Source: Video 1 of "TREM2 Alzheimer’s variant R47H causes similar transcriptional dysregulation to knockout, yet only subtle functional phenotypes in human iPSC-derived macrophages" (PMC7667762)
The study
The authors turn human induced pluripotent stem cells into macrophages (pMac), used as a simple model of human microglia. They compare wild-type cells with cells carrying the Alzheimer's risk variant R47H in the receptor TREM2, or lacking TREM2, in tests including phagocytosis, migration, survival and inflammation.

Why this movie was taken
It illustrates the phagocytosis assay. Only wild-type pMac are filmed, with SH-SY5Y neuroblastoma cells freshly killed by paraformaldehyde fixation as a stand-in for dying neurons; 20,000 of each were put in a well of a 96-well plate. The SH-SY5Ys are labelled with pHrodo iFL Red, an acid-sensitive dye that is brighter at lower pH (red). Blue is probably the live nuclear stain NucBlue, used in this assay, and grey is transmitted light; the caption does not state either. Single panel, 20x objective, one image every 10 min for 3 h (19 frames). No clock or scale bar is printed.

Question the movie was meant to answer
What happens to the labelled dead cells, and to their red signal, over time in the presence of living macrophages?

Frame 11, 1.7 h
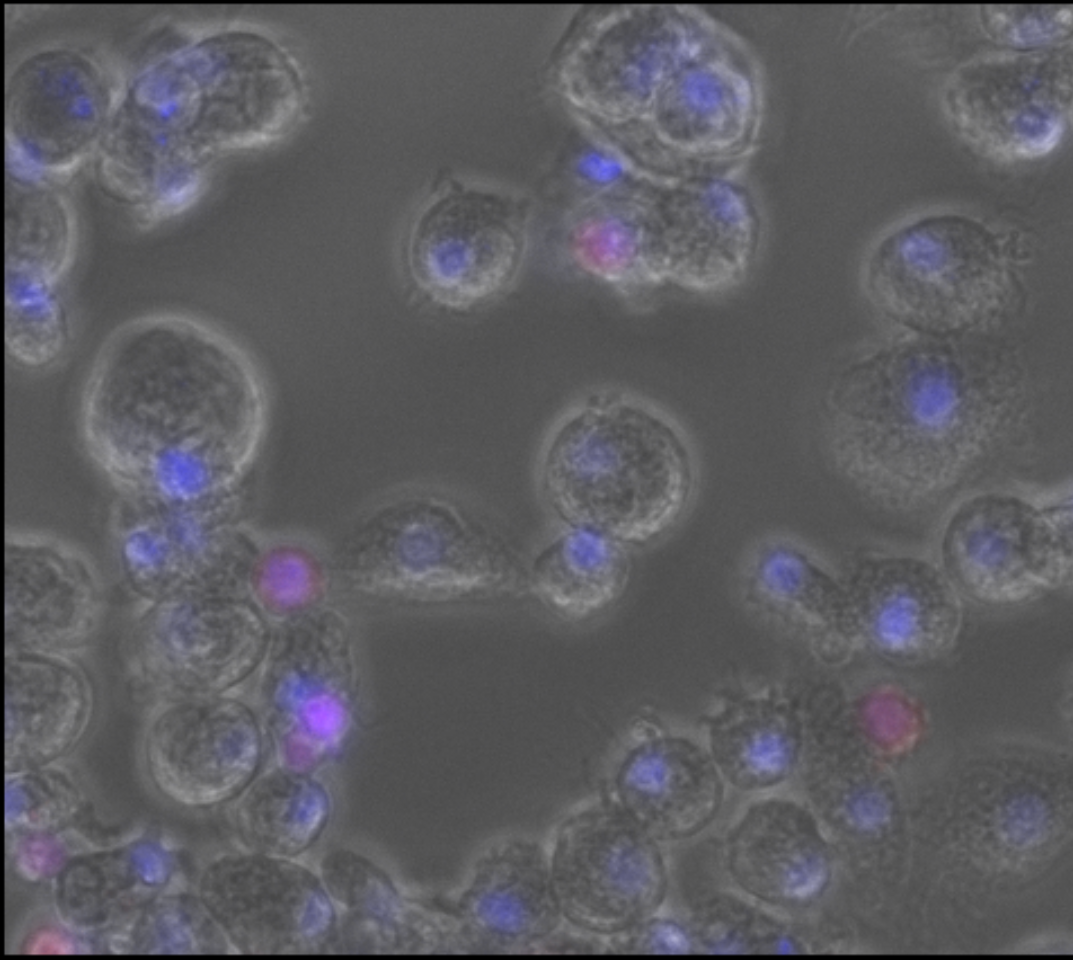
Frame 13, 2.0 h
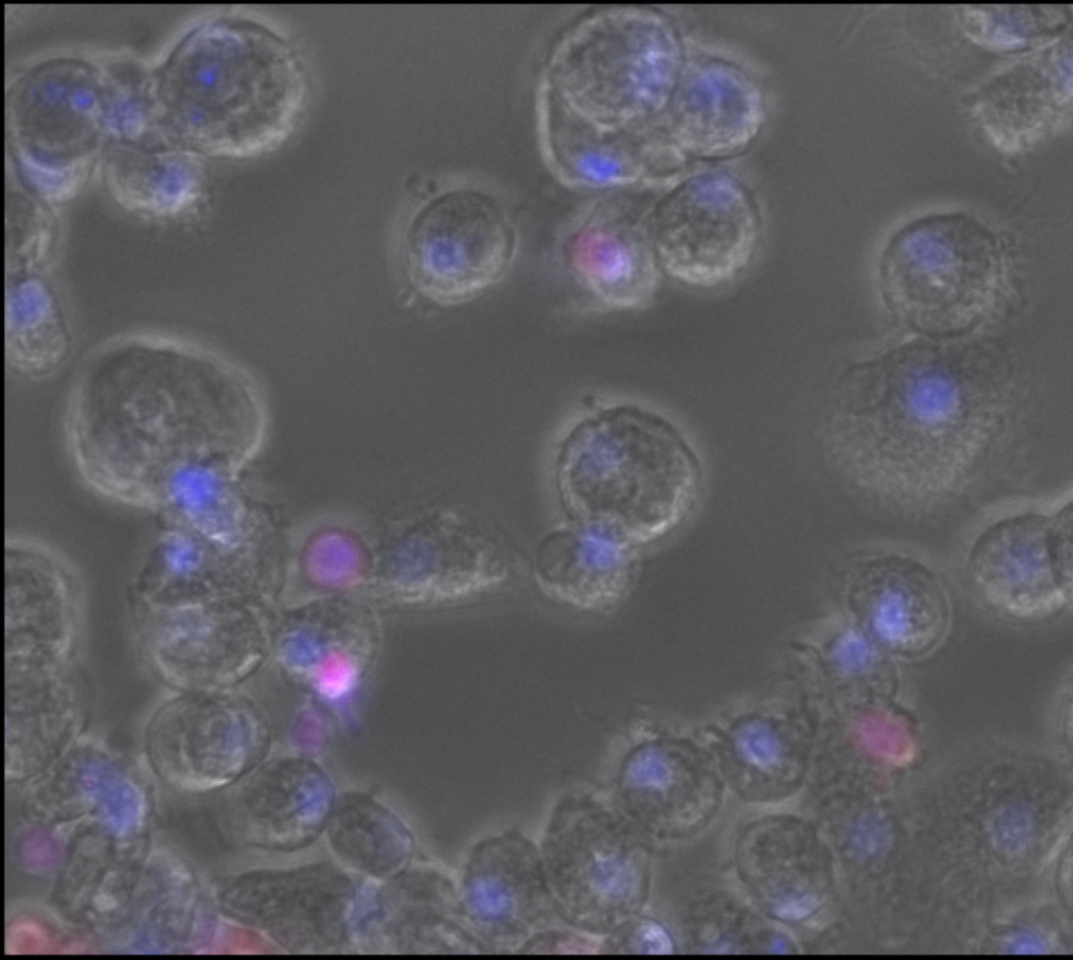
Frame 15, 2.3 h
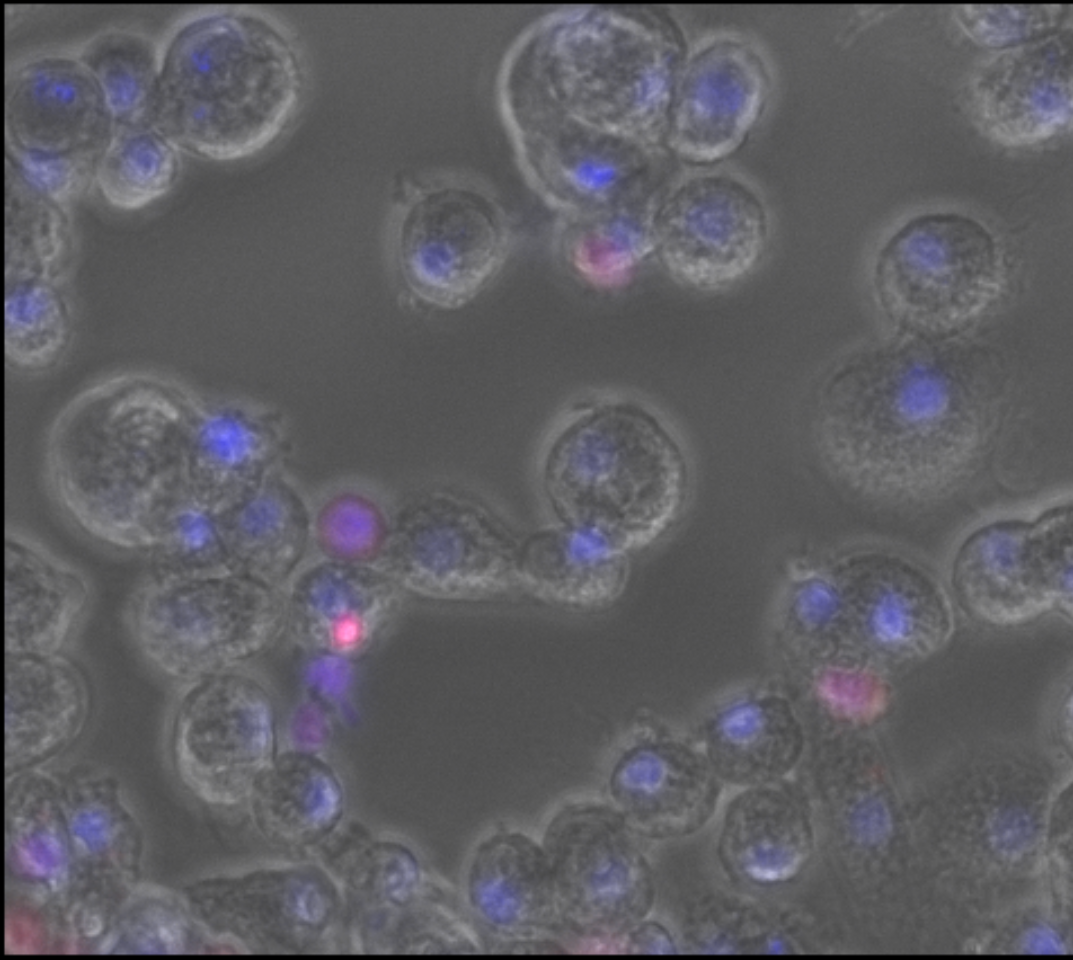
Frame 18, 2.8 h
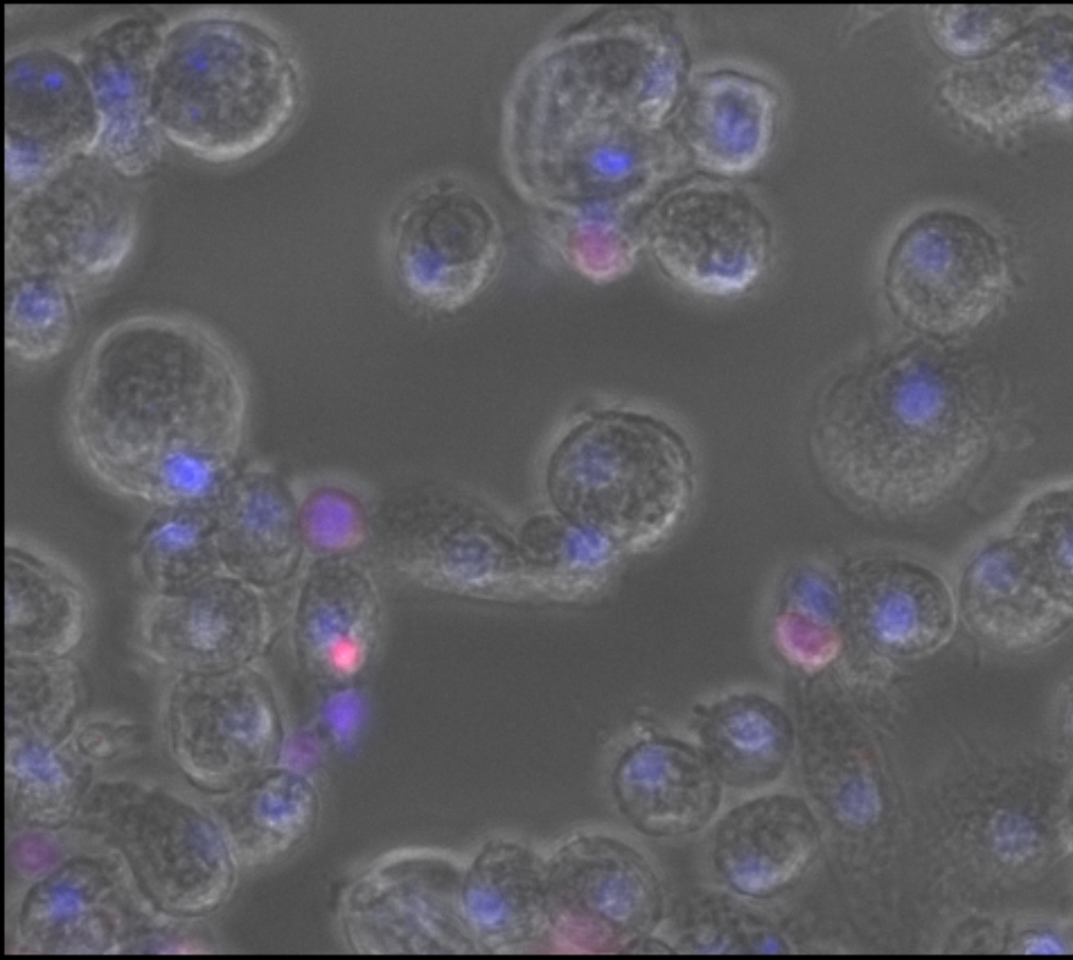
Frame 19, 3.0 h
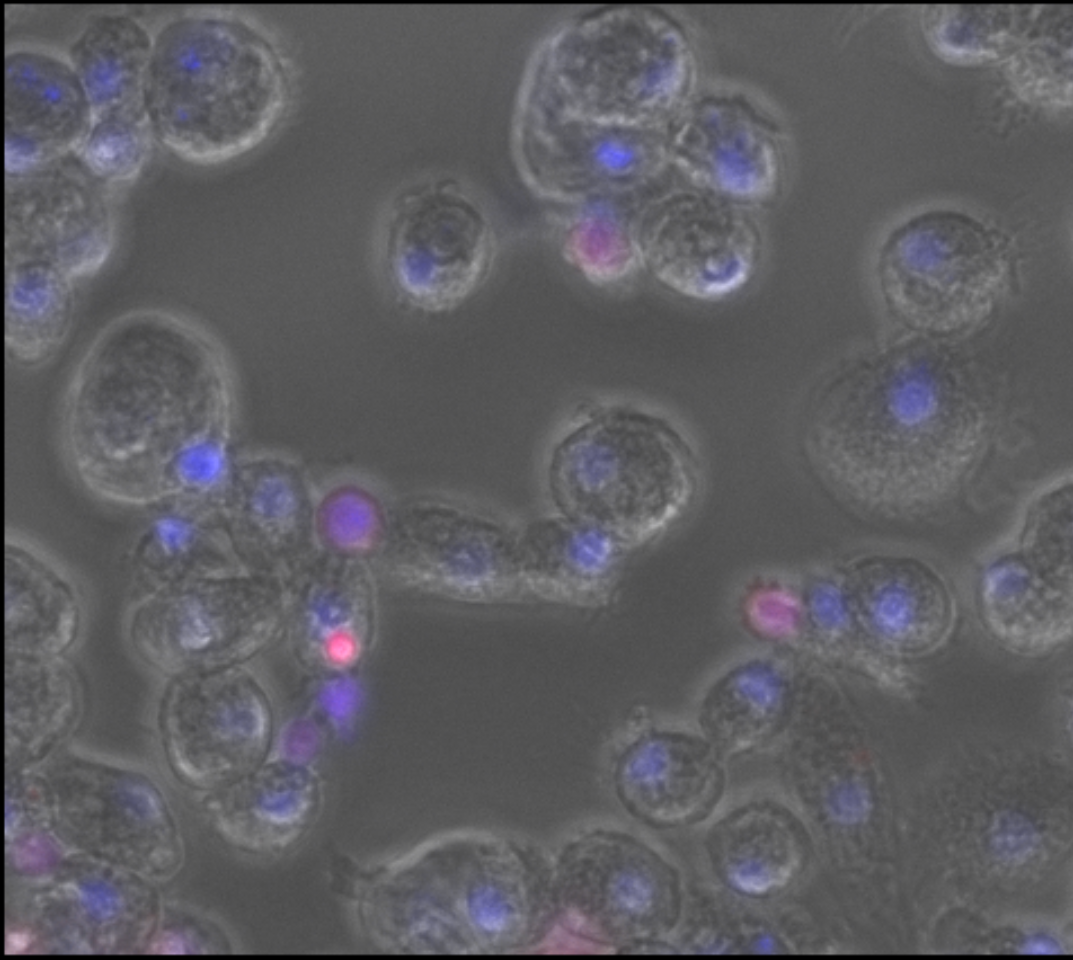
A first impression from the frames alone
One corpse is split into a pHrodo-rich, DNA-poor bite and a DNA-rich, pHrodo-poor remnant. Seen: the small macrophage overlaps the bright lobe at frames 11-12. By frame 14 an intense, compact pHrodo body lies beside its nucleus with little nuclear stain, while the remnant outside keeps most of the stain and looks poorer in pHrodo than the lobe did. The body travels with the cell to frame 19. Established: pHrodo iFL labels amines, mostly protein, and brightens in acid. Inference: the macrophage took protein-rich cytoplasm or membrane and left the nucleus, so partial, material-selective uptake can occur even from fixed prey. A red-signal assay would score a full event although the corpse was not cleared. A loose cytoplasmic piece detached from its nucleus is the plain alternative.

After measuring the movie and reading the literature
Macrophage carries off part of a fixed corpse
In one event, a human macrophage carries off roughly half of a chemically fixed dead cell or clump, which then glows acid-red, while the rest stays outside with most of the DNA stain; the removed piece also carries DNA stain, and whether one corpse was cut or stuck pieces were pulled apart is not known.

The decisive test, whether the bright lobe was one corpse or stacked pieces, cannot be run: the movie is a single blurred plane. What follows rests on one large split among four red objects followed throughout.

For nearly two hours a bright lobe sits with a dimmer lower lobe and a side rod. A macrophage covers it at frames 11-12, and by frame 14 carries off a compact, intensely red body in a vacuole. A dimmer remnant, with the rod, stays outside. No red was near the macrophage nucleus earlier (frames 8-10).

The split is measurable. The remnant keeps about 38% of the lobe's red (up to half in single frames) and 55-65% of its blue. Remnant plus bite recover 80-90% of the blue, and the lower lobe is roughly stable, so focus or bleaching is not the cause. Remnant blue:red rises from about 2.4 to 3.3, then 3.7.

'Protein taken, DNA left' is weaker. The bite holds about a quarter of the lobe's blue when first resolved, and this falls, unevenly, while the remnant does not fade. Red bleed does not explain it. The missing part was only about twofold poorer in blue relative to red. Fig. 2A shows pHrodo brightest over the corpse nucleus, so red is not a cytoplasm marker. Macrophages, not corpses, were given NucBlue, so corpse blue probably reports dye access as well as DNA.

Cut or pulled apart? In frames 6-12 red and blue are concentric; simulation puts any sideways offset below about 4 px. But in frames 1-4 the centres differ by 2-4 px, the object had three parts, and depth is unresolved. I favour pre-existing pieces, about 65:35.

A second, much smaller event corrects my first count. A faint red speck with almost no blue stays near a macrophage nucleus after the right-hand corpse moves on, while the corpse's red is unchanged. It could be a nibble or shed debris. It shows that red, blue-free fragments occur here, not how they arise.

The paper reports none of this; its Fig. 2 shows pHrodo bodies of several sizes, and its Additional file 1 was unavailable. The nearest opened work finds that macrophages nibble soft, antibody-coated cells and that fixation suppresses nibbling. One large piece from a fixed object is a modest new case. That a spot count could score a piece as an event is inference from one event. Confocal stacks before contact, with a pH-insensitive corpse label, would decide.

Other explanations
1. Two stacked or loose pieces, one eaten whole (about 65%). For: multi-part object; red-blue offset in frames 1-4; Fig. 2B shows clumps and small pHrodo bodies. Against: uniform, concentric lobe in frames 6-12. Depth untested.
2. Selective bite, nucleus left (about 10%). For: remnant blue:red rises from 2.4 to 3.3-3.8; a blue-free red speck elsewhere. Against: bite holds about a quarter of the blue; missing part only about twofold poorer; no segregation in the lobe; Fig. 2A shows pHrodo brightest over the nucleus; the speck may be debris.
3. DNA-poor look made after uptake by acid, digestion or dye loss (contributes, about 55%). For: bite blue falls from 67-72 to 46-51 while the remnant does not. Against: the fall is uneven, mostly between frames 14 and 16, and overlap with the macrophage nucleus adds error. Does not explain the remnant's own change.
4. Display, focus or bleaching artefact (<5%). Against: lower lobe roughly stable, blue 80-90% recovered, no red bleed. Clipping does limit lobe blue and bite red.
5. Red body already in the macrophage (<5%). Against: no red around its nucleus in frames 8-10.

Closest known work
Nearest: PMC12716991 (opened). Macrophages trogocytose soft targets; stiffening by apoptosis or mild glutaraldehyde favours whole phagocytosis and nearly abolishes trogocytosis, partly rescued by dense antibody. Same: a macrophage taking part of a cell. What is left as new: one large, DNA-bearing piece taken from a PFA-fixed object without added antibody, if it was one cell.
PMC7612538 (opened): multiple macrophages often needed to clear one fragmenting corpse in Drosophila (Video S6). Same: piecewise clearance. Differs: the corpse fragments itself.
PMC12632748 (opened): C. elegans linker cell splits and two cells take the pieces; the small one lacks nuclear proteins. Differs: programmed splitting.
PMC3022012 (opened, a check, keyword passages; details from its abstract): submicron puncta from rituximab-coated B cells.
PMC4553390 (opened): zebrafish microglia ingest neuronal debris.
PMC4878183 (abstract only): dead adipocytes digested in external compartments.
PMC7667762 (opened): source.

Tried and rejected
- Two Gaussian models with clipped pixels censored, plus apertures: same direction, but remnant red ranges 38-61 and lobe blue widths hit the bound in the first model. Frame 13 cannot be divided and was not used.
- Simulation of two side-by-side pieces: the test detects offsets of 4 px or more; frames 6-12 fall below, frames 1-4 do not. It is blind to depth.
- Remnant subtraction: missing part lies within the lobe, offset about 5-10 px; blur prevents deciding.
- Lower lobe as focus/bleaching control: roughly stable, though its blue rises slightly.
- Red-to-blue bleed: about zero in both movies.
- Search for repeats: my first statement that none splits was wrong; a small red, blue-free speck remains after the right-hand corpse moves away.
- Additional file 1 requested and refused.
- Literature: all 10 searches used; no nucleus-sparing bite from a fixed corpse returned, but only titles and abstracts are searched.

